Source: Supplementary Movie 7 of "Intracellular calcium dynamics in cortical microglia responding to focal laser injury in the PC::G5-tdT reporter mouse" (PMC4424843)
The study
The authors image microglia through a cranial window in living, anaesthetised mice by two-photon microscopy, injure a small spot of cortex with the laser, and test how inflammation (LPS) and drugs affect calcium signals and process movement.

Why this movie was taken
It belongs to the experiments with bicuculline, a GABA-A blocker that raises neuronal excitation. From the text, the mouse was probably given LPS under the skin 12 h earlier, with 250 µM bicuculline applied to the cortex 30 min before imaging. Aif1(Iba1)-IRES-Cre drives expression mainly in microglia in the superficial layers: tdTomato (red) marks the cells and GCaMP5G (green) brightens when calcium rises; overlap looks yellow. The injury site is described as a bright autofluorescent sphere, 10–15 µm across. Single merged view. Sessions usually lasted 20 min at 8 s per frame, but this movie's timing is not stated; no clock or scale bar is evident.

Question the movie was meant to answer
What does microglial calcium do, over time and across the field, under these conditions?

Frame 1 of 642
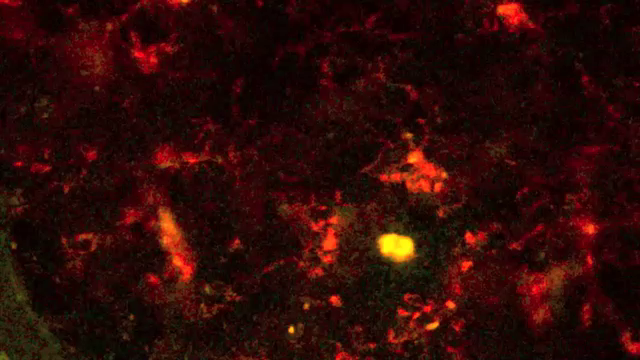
Microglia, the resident immune cells of the cortex, tile the superficial layers here, each holding a territory and sampling it with fine processes. Known work shows that ATP and ADP leaking from damaged cells act on their P2Y12 receptors, steering processes toward a wound, while P2Y receptors coupled to calcium stores can raise cytosolic calcium. GCaMP5G reports that calcium and tdTomato shows the cell's shape. The experiment asks how often and where calcium rises around a laser injury when the microglia have probably been primed by LPS and bicuculline has released neurons from GABA-A inhibition, which could add ATP and other activity-linked signals.

The injury has already been made: the compact sphere, bright in both channels, fits the autofluorescent lesion, so its signal is not calcium. Most microglia are at low calcium, with tdTomato dominating their somata and broken-looking process segments, which probably pass in and out of the optical plane. The nearest large cell has a lumpy body with short, thick branches, perhaps an LPS effect or an early injury response. An elongated cell farther off and a few small spots carry more signal in the GCaMP channel, but one frame cannot separate raised calcium from autofluorescence. No processes yet form a closed ring around the lesion.

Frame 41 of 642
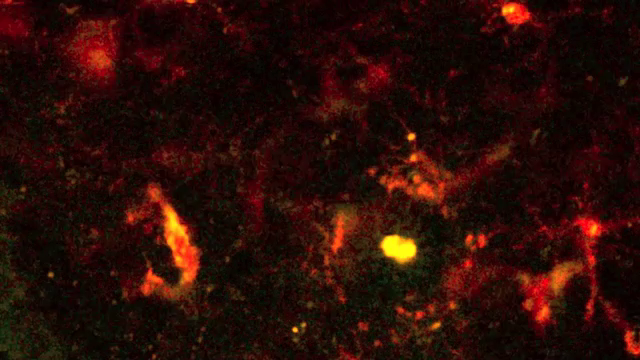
The microglia around the wound probably begin to draw processes toward it, but so far only slightly. The inner border of tdTomato-rich fragments moves in on most flanks by about a tenth of a lesion diameter, while a stable speck farther away keeps its distance from the lesion. Larger changes come from depth: fine processes fade across the field while other cells sharpen, gradually at first and more abruptly near the end. One cell far from the lesion now shows its soma and long processes, whereas the cell beside the lesion is reduced to a single rod. Slow brain movement or refocusing explains those scattered changes better than simultaneous remodelling.

The elongated cell brightens most and reveals a hooked lower end, but tdTomato rises along with GCaMP, so this is weak evidence for calcium. Very early, GCaMP in its body rises slightly for a moment without tdTomato, too faint and brief to call a transient. Its upper part stays GCaMP-rich throughout, suggesting sustained calcium or autofluorescence. Its curved form could belong to a perivascular macrophage, which Iba1-Cre can also label.

The lesion stays compact, with a clear gap around it. The nearest cell's lumpy shape, earlier linked to LPS or injury, may partly reflect where the optical plane cut it.

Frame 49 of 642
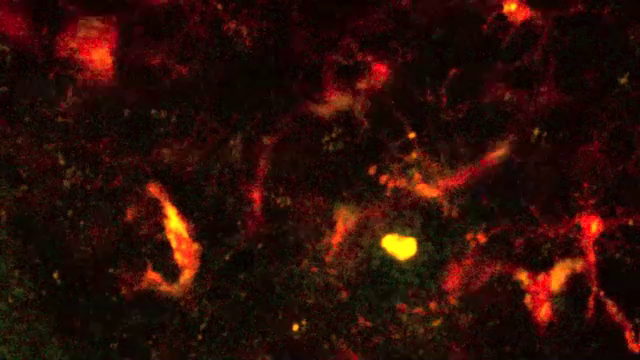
The microglia show no clear calcium transient, and this interval is too short, about two acquired images, for any advance on the wound to be visible; the tissue seems to keep shifting through the optical plane, exposing different parts of the same cells. The lumpy cell beside the lesion loses some of its bead-like pieces while a broad, smooth extension pointing away from the wound sharpens. A hazy cell on the other flank gains tdTomato, and a faint process appears between the lesion and the elongated cell. Such gains and losses in separate cells fit a depth change better than growth.

The forked cell is more informative: one arm and the tip of another carry relatively more GCaMP signal, while the trunk stays tdTomato-rich. Both reporters should fill the cytosol, so this contrast could mean locally raised calcium, though autofluorescence or an overlapping second cell would look similar. The arm was already GCaMP-rich and brightens as the cell sharpens, so this is not a calcium onset. No processes enclose the lesion, and the elongated cell's GCaMP signal remains steady.

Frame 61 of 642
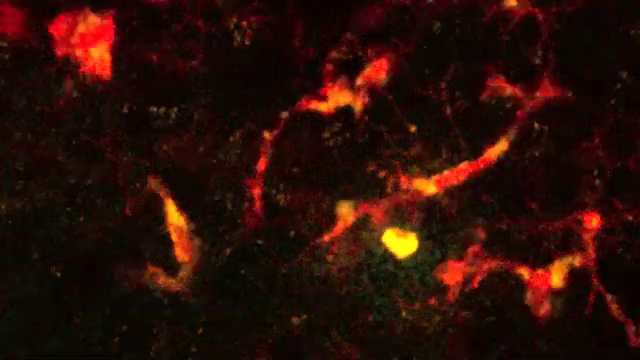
The microglia around the wound now come into view as longer, connected cells, mainly because the optical plane has reached more of them. Tissue on the wound's far flank, the forked cell's neighbour and the distant large soma sharpen gradually and then in one late step, while the elongated cell's hook fades and the beads by the lesion nearly vanish. Such opposite, near-simultaneous changes fit depth drift better than growth.

The smooth extension now reaches a branched cell away from the wound, and the short streak joins a tdTomato-filled process skirting the lesion. This near-continuous chain may be one stretched microglion or several cells lined up along a vessel, which is unlabelled. The lumpy "short-branched" cell of the first note was therefore probably a partial slice, weakening its use as evidence of LPS activation.

The extension's ends stay GCaMP-rich, but tdTomato brightens too, so no calcium transient is established. The skirting process does not yet enclose the lesion.

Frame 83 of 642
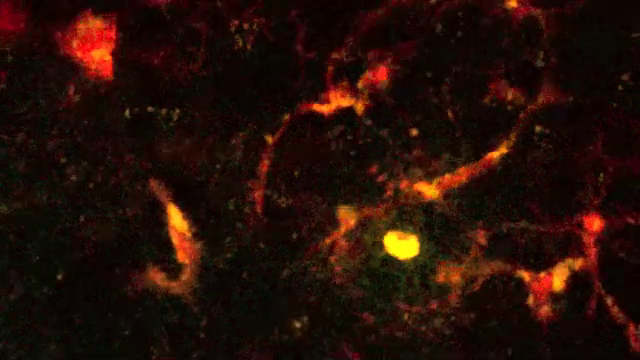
The microglia show no clear calcium transient, and any advance on the wound cannot be judged here because the process front lies at another depth; the tissue seems to be drifting partly back toward an earlier depth. The smooth extension thins and dims, and the branched cell at its far end nearly disappears, slowly at first and faster late in the interval. Meanwhile the elongated cell's hook sharpens again, faint beads return beside the extension, and a long curved process of the forked cell becomes easier to follow. This partial reversal strengthens the depth explanation and argues that the beads are slices of processes or cells rather than fragments of a microglion that broke up.

In the flank cell by the lesion, tdTomato falls more than GCaMP, raising their ratio. That could mean modestly higher calcium, but GCaMP does not brighten, and haze from the nearby lesion would weigh more as the cell dims. The skirting process also fades, and no processes enclose the lesion.

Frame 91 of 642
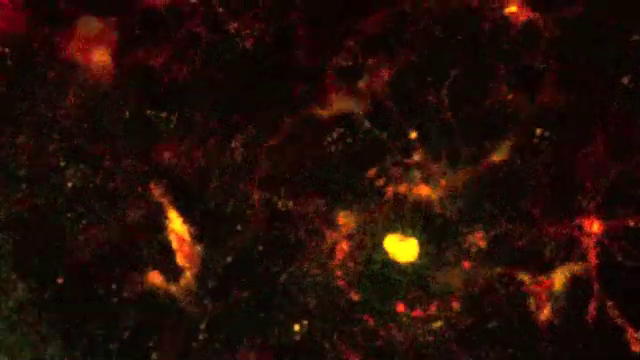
Microglial processes are probably gathering around the wound: an arc of tdTomato-rich spots and short segments now lies along two flanks of the lesion. Bulbous tips facing a wound look like this in other laser-injury studies, where ATP/ADP acting on P2Y12 draws them in. Some spots were already faintly present and sharpened as the plane returned, but compared with the similar view in the first minute the fragments now lie roughly a fifth of a lesion diameter nearer the wound on several flanks. They carry little GCaMP signal relative to tdTomato, giving no sign of raised calcium in the possible tips.

Meanwhile the smooth extension breaks into beads near the wound and a faded remnant at its far end, the cell with the long curved process nearly disappears, and the distant large soma dims. Those simultaneous losses in separate cells again favour depth drift over retraction or falling calcium. The elongated cell stays GCaMP-rich without a transient. The stronger test of the response is whether the arc tightens while neighbouring cells hold steady.

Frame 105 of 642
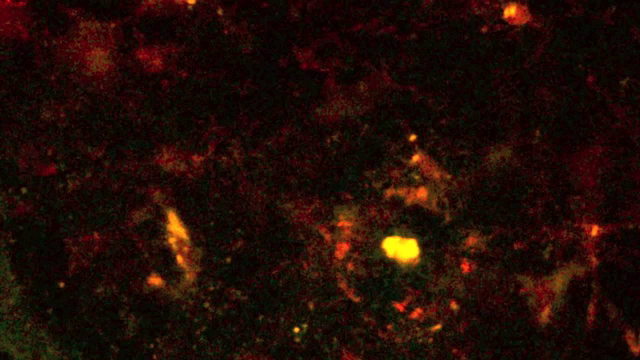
The microglial processes around the lesion stay roughly where they were, which is expected over a stretch of about 26 s and does not count against a slow advance. The plane also shifts early in the interval, so the test set in the last note cannot be made yet. The elongated cell, the forked cell and the remnant of the smooth extension all dim in both reporters, mostly in one early step, which argues against a shared fall in calcium.

The arc's spots persist while those cells fade, and one between the lesion and the forked cell strengthens in tdTomato without a matching GCaMP rise. These are probably process tips crossing the optical plane near the wound. On the opposite flank, spots now resemble a curved streak, and a hazy veil links beads near the former extension, supporting slices of continuous processes.

A dark gap still separates the arc from the lesion on all flanks. No calcium transient is evident.

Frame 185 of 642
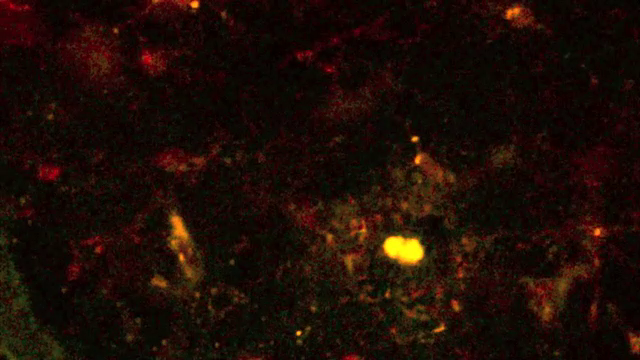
Microglial processes are now converging on the wound. Along nearly every flank the border of tdTomato-rich spots and fragments moves inward by roughly a third of a lesion diameter and the dark gap shrinks, while the forked cell, the distant somata and a stable speck keep their places and the optical plane hardly changes. Taking the lesion as 10–15 µm across and 8 s per acquired image, the front advances at about 1–2 µm/min, within the range reported for damage-directed microglial processes in mouse cortex (PMC6513965). As they advance, compact spots break into many finer pieces, as expected if process ends branch while exploring the damage, and the thick piece facing the lesion thins into a granular veil.

Advance on most flanks at once, toward one point, fits a shared attractant such as ATP/ADP acting on P2Y12. It proceeds with no sustained GCaMP rise. Fragments on the flank opposite the former extension look GCaMP-richer for about one acquired image, a possible brief local transient.

The slower shift toward GCaMP elsewhere comes mainly from tdTomato fading, which also happens in cells far from the wound, so it is better explained by bleaching than by calcium.

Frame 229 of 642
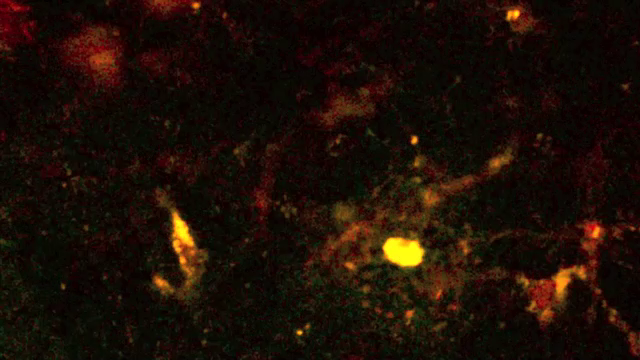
The microglial processes keep closing on the wound until the plane jumps. For most of the interval the forked cell and distant somata hold nearly still while the tdTomato-rich front moves inward on most flanks, until on some it lies close to the lesion's edge. Just before the jump, tdTomato close to the lesion is for the first time as dense as farther out, so the dark gap has largely filled. Then, in one late step, the smooth extension reappears along its old path, the forked cell and elongated cell with its hook brighten, and several tdTomato-rich spots farther away vanish. Such opposite changes in separate cells fit a depth jump, not a response.

The forked cell's arm brightens in both reporters, and the same GCaMP-rich arm and tdTomato-rich trunk return as before. A contrast this stable points to sustained calcium, autofluorescence or an overlapping cell, not a new transient.

A thin process from the forked cell's neighbour, ending in a cluster of spots that has crept toward the lesion, becomes easier to follow. It is probably part of the advance, although the jump itself also makes it look longer. Convergence still proceeds without a clear GCaMP rise.

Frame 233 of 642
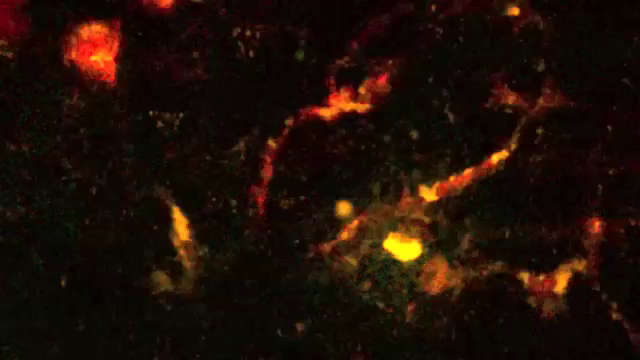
The microglia did not visibly grow or signal in this interval of about 8 s. Between one acquired image and the next, a different depth of tissue comes into view. The distant large soma, the cell with the long curved process and the smooth extension with its branched far end all sharpen, while the elongated cell's hook and many spots around the wound fade. Microglial processes advance only a micron or two per minute, so they could not extend that far, in so many cells, in 8 s.

The extension and the streak skirting the lesion return along the paths seen around frame 61, so these cells have probably kept their large-scale shape while finer processes moved in on the wound. The extension also regains GCaMP-rich ends on a tdTomato-rich shaft, a recurring contrast that fits sustained local calcium, overlap or autofluorescence better than a transient. The distant soma gains mainly tdTomato, suggesting low calcium.

The thin process heading for the wound is nearly gone at this depth, so its advance cannot be followed here. A rounded body beside the lesion becomes clearer.

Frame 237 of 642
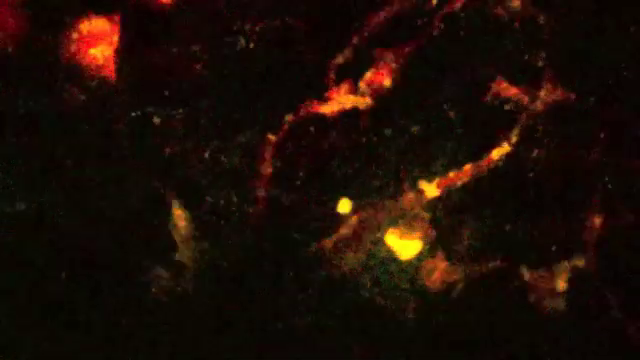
The microglia again hold still until the next acquired image, when a further depth comes into view, continuing the direction of the last jump. The cell with the long curved process now shows two long, tdTomato-rich processes leading away from the wound, and the branched cell at the far end of the smooth extension sharpens, while the elongated cell and forked cell dim in both reporters. Because these losses are shared by tdTomato, they say little about calcium falling.

The one spot that might suggest a calcium rise is the small round body beside the lesion, which jumps from dim to very bright and shifts toward GCaMP. It brightens at the same step, however, and the lesion changes outline too, so a compact autofluorescent particle coming into focus, perhaps injury debris, is more likely than a transient. The extension keeps its GCaMP-rich ends and its position. At this depth only a diffuse veil joins its base to the skirting streak, so the fine processes that were closing on the wound are probably out of view rather than withdrawn.

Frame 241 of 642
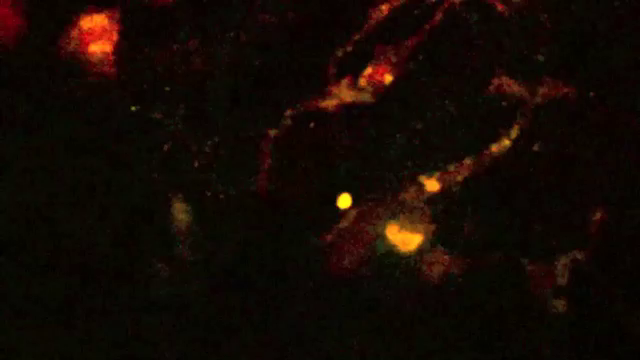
The microglia show no calcium transient or directed growth here; they hold still and then another depth of tissue comes into view in one step. The upper process of the cell with the long curved process strengthens, and a further branch appears near its far end, while that cell's body, the smooth extension and the elongated cell dim, mostly in both reporters.

The lesion shows why the balance of the two reporters must be read carefully near the wound. It should be autofluorescent and carry no calcium signal, yet it turns from an even mixture to tdTomato-dominated as it dims, because its tdTomato-channel signal was saturated before. Small ratio shifts in nearby cells, including the extension's wound-facing end, therefore cannot be read as falling calcium. The small round body stays intensely bright in both channels while its neighbours fade, again suggesting a dense autofluorescent particle rather than a microglial process tip.

Focus has now stepped in several successive acquired images, each about 8 s apart. The plane has left the converging processes, so their state around the wound cannot be judged.

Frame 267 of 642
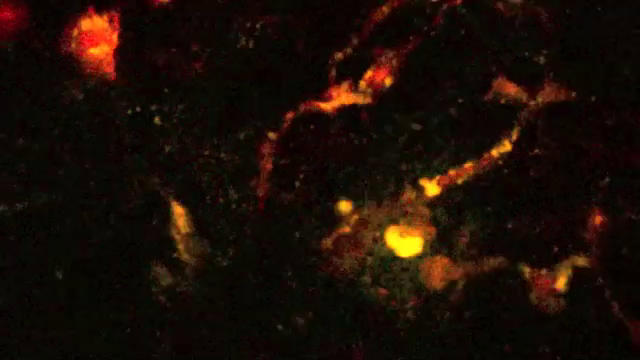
The microglia dim together and then recover with their large-scale shapes intact, which fits the optical plane moving away from them and back. The extension, the elongated cell and the cell with the long curved process fade in both reporters, then brighten in two steps along their old paths. The small round body stays intense through the fade and dims only in the last step, as its neighbours become brightest. A shared change in illumination would not reverse it, so it probably lies at another depth.

The lesion follows the cells, and its recovery shifts it toward the GCaMP channel although it should report no calcium, at least partly because its tdTomato-channel signal saturates first. The similar shift in the extension's wound-facing end therefore cannot be read as a calcium rise.

The rounded body beside the lesion regains a thin process toward the forked cell, supporting the view that its earlier loss was a depth effect. A streak and granular haze now border the wound where a dark gap lay earlier in the movie; they are probably processes that closed in before the plane moved away, although scattered lesion light may add to the haze.

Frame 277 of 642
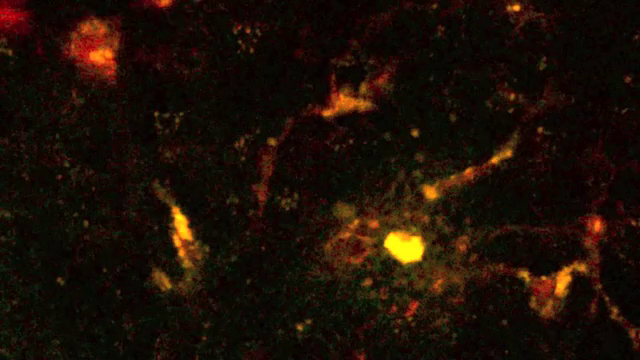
The microglia seem to be holding their large-scale shape while the optical plane returns toward the depth seen around frame 229, and it now shows processes hugging the wound. In two steps, the elongated cell brightens and regains its hook, while the cell with the long curved process and the branched far end of the smooth extension fade. The small round body beside the lesion dims into a broader haze, as a particle leaving focus would. The rounded body by the lesion gives way to scattered tdTomato-rich spots, and such spots and haze lie close to the lesion on most flanks, where the gap was wide in the first minutes. The convergence seen before the jumps has therefore been kept.

The forked cell's neighbour again shows a thin process running toward the wound, along the path it had before. Its reappearance is a depth effect, but its leading cluster of spots has not yet reached the lesion.

No calcium transient is evident. The elongated cell gains both reporters, and the distant large soma looks more GCaMP-rich in places mainly because tdTomato falls. The extension keeps its GCaMP-rich ends even as it thins.

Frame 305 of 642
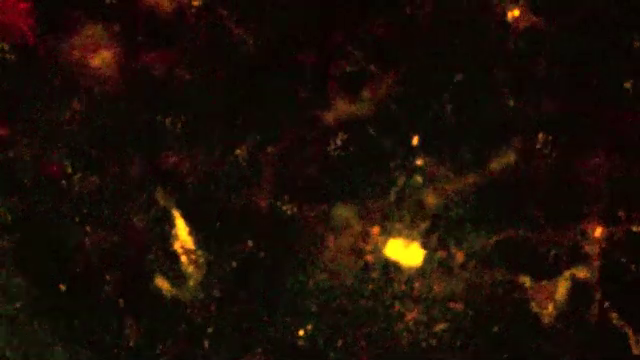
The microglial processes have now reached the wound's edge on most flanks. Where a dark gap once surrounded the lesion, tdTomato next to it is denser than farther out, and the inward-moving front can no longer be separated from the lesion except on the side facing the forked cell's neighbour. At 8 s per acquired image this takes about nine minutes from the first frame, all without a convincing calcium transient. P2Y12, the receptor known to steer such processes, couples to Gi (PMC5713335), so directed advance need not bring a large calcium rise, though small signals could be missed.

The plane is still drifting smoothly: the smooth extension, the branched cell with the long downward process and the distant large soma fade steadily, while the elongated cell's hook fills in.

A row of three beads leading away from the lesion sharpens as the extension fades. They may be swellings on a process. The outermost brightens in both reporters, so it gives no clear sign of rising calcium. The extension's far end keeps its GCaMP signal while its shaft loses mostly tdTomato, so its GCaMP-rich look need not mean new calcium. The thin process toward the wound keeps its path, its tip still short of the lesion.

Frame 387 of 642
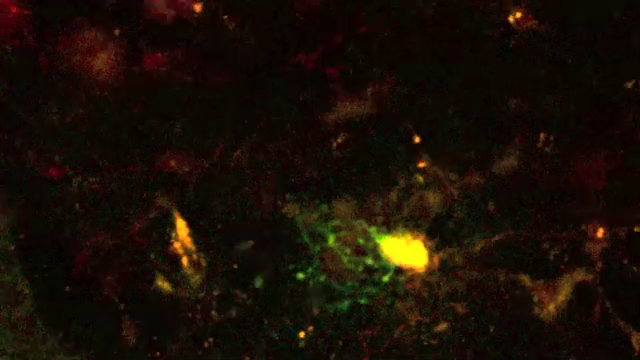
Microglia beside the wound now raise calcium throughout their fine processes, the first strong calcium event in this movie, and it follows the arrival of processes at the lesion. First, the thin process of the forked cell's neighbour completes its approach and touches the lesion with no GCaMP surge. A faint GCaMP rise then passes on the flank opposite the extension, and a distant small cell away from the wound flares for about one acquired image around frame 349, its body and nearby processes gaining GCaMP while tdTomato stays steady.

Then a lacy GCaMP-rich mesh lights up on the flank facing the elongated cell. It begins in outer branches far from the lesion, fills the part touching the lesion in the next image about 8 s later, and then extends to lower branches while the earlier ones stay lit. tdTomato does not rise with it and neighbouring cells nearly hold steady, so depth drift is a poor explanation.

ATP from damaged cells acting on P2Y receptors is a plausible trigger, with bicuculline-driven activity perhaps adding to it. The inward order could mean calcium passing between branches, or several cells responding. A labelled non-microglial cell is also possible. The mesh occupies territory that tdTomato-rich processes crossed earlier, which favours microglia.

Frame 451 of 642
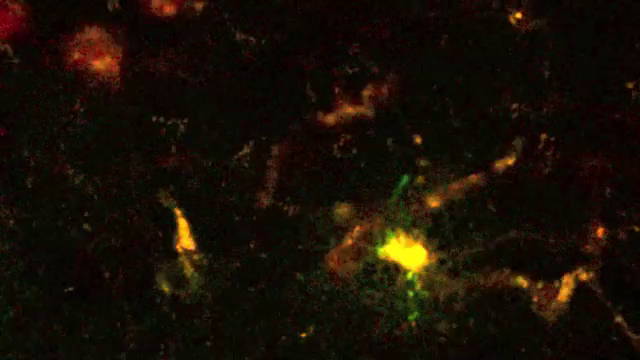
Calcium activity now appears in turn in microglial territories around the wound. The first mesh stays lit, then fades as a second arbor lights up on the flank where the smooth extension lay. There, GCaMP appears first in a thick process and outer branches, then fills a network down to the lesion within about two acquired images, before fading until little more than that process remains. Each bout lasts roughly half a minute to a minute and a half at 8 s per image. Weaker signal follows on a third flank while the second arbor is still bright; it dims and then rises again, ending as a beaded process. As it returns, branches of the first mesh briefly relight. tdTomato in neighbouring cells stays nearly steady through the main rises and falls, so these are probably true transients.

Separate, staggered domains suggest several cells responding in turn, perhaps to spreading ATP or to local release by active neighbours; labelled astrocyte-like cells remain possible. The second arbor converges near the inner beads, so these may belong to this cell.

Fine GCaMP-rich spikes border the lesion, possibly the tips of processes that have reached it. The extension's late return, with the forked cell sharpening, is a depth shift, so the final dimming is uncertain.

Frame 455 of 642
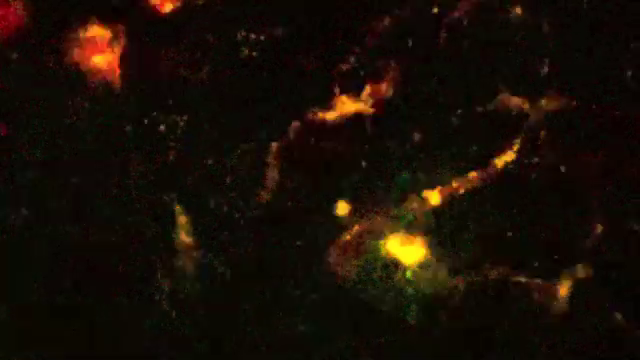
The microglia hold their large-scale shape while the optical plane jumps back toward the depth seen around frames 233-237, so this interval says little about calcium. Nothing changes at first. Then, in one step, the smooth extension sharpens along its old path with its branched far end, and the distant large soma and the cell with the long curved process brighten. The elongated and forked cells dim in both reporters.

The second arbor's thick GCaMP-rich process nearly disappears in that step, as do most of the fine spikes on the lesion, so neither a calcium fall nor process retraction can be inferred. A faint GCaMP-rich haze and a dimmer process on the opposite flank remain, perhaps parts of still-active arbors just out of focus.

The small round body again becomes compact and bright in both channels as this depth returns. That repeatability supports a stable, probably autofluorescent particle over a calcium transient. The processes that had closed on the wound cannot be followed at this depth.

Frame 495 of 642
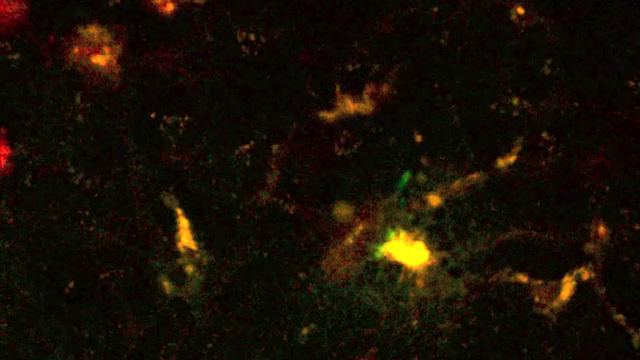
The optical plane drifts smoothly back toward the elongated cell's depth, and this recovers a GCaMP-rich process that seemed lost. The smooth extension and the distant large soma fade, the small round body blurs to haze, and the elongated and forked cells sharpen. The second arbor's thick process returns in its old place, faint at first and clearer at the end, with little tdTomato. Its disappearance at the last jump was therefore probably defocus, and its calcium may have stayed raised or risen again.

The elongated cell fires a brief local calcium transient. Late on, its lower half and hook fill with GCaMP-rich signal in a single acquired image, about 8 s, and lose it by the next, while the cell's upper body stays bright and the surrounding structures barely change. A smooth focus drift would not switch on and off that fast, so at least part of this cell's signal is calcium, even if its steady GCaMP-channel glow is not.

Fine spikes fringe the lesion, GCaMP-rich on one flank, perhaps process tips touching it. The thin process from the forked cell's neighbour reappears along its earlier path toward the lesion, so its contact with the wound has probably been kept.

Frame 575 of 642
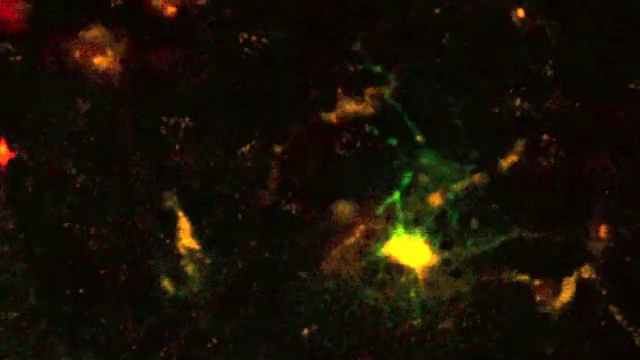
The second arbor beside the wound fires again, and more than once, so this cell, or small group of cells, produces repeated calcium transients. Early on, between two acquired images, GCaMP fills a forked process touching the lesion, the network around the inner bead and two long outer branches. The fork's base and one outer branch dim within about half a minute, while the network persists longer and the other outer branch dims and then brightens again before fading. Late on, the fork and the first outer branch relight along their old paths, but the network stays weak. The first decline occurs while the beads and neighbouring cells look similar, so it is probably a real calcium fall; slight depth shifts around the other changes make their size less certain.

Branches switching on and off separately could mean local calcium domains or overlapping cells, perhaps driven by continuing ATP release. The distant small cell also flares again, for about two acquired images, with its tdTomato steady, so activity is not confined to the wound's edge and that cell repeats. The thin process on the opposite flank also ends more GCaMP-rich along its old path. Reappearing branches reveal signalling, not growth.

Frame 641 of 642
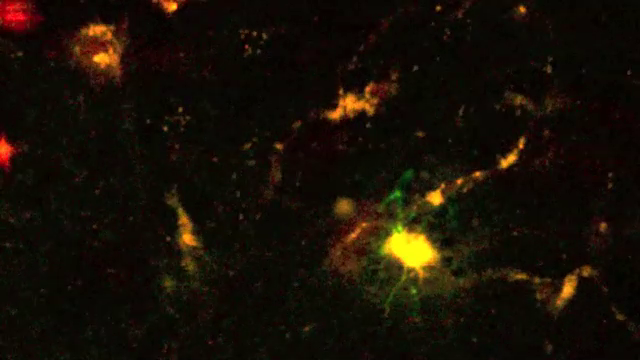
The forked cell's neighbour now fires the clearest single-cell calcium transient of the movie. Its thin process is faintly GCaMP-rich first; then, within one acquired image of about 8 s, GCaMP surges along its whole length, a side branch and the area around the small soma, too fast here to tell where it began. The soma's glow fades first, after about 20 s, while the process stays bright for about 40 s before disappearing. Nearby tdTomato structures hold nearly steady during the rise, so it is probably real. The final loss coincides with the smooth extension sharpening, so defocus may have hastened it. The signal joins soma and process as probably one tdTomato-labelled cell, and it comes minutes after that process reached the lesion.

Meanwhile the second arbor's network and outer branch fade, while its fork dims slowly but persists, perhaps because its contact with damaged tissue keeps local P2Y signalling active. Fine GCaMP-rich processes on the lesion's far side from the fork become clearer late, though depth could contribute.

Overall, microglial processes first closed on the wound with little calcium, then calcium rose in staggered, repeated events, mainly in arbors touching it. Without controls, LPS, bicuculline and injury cannot be separated.

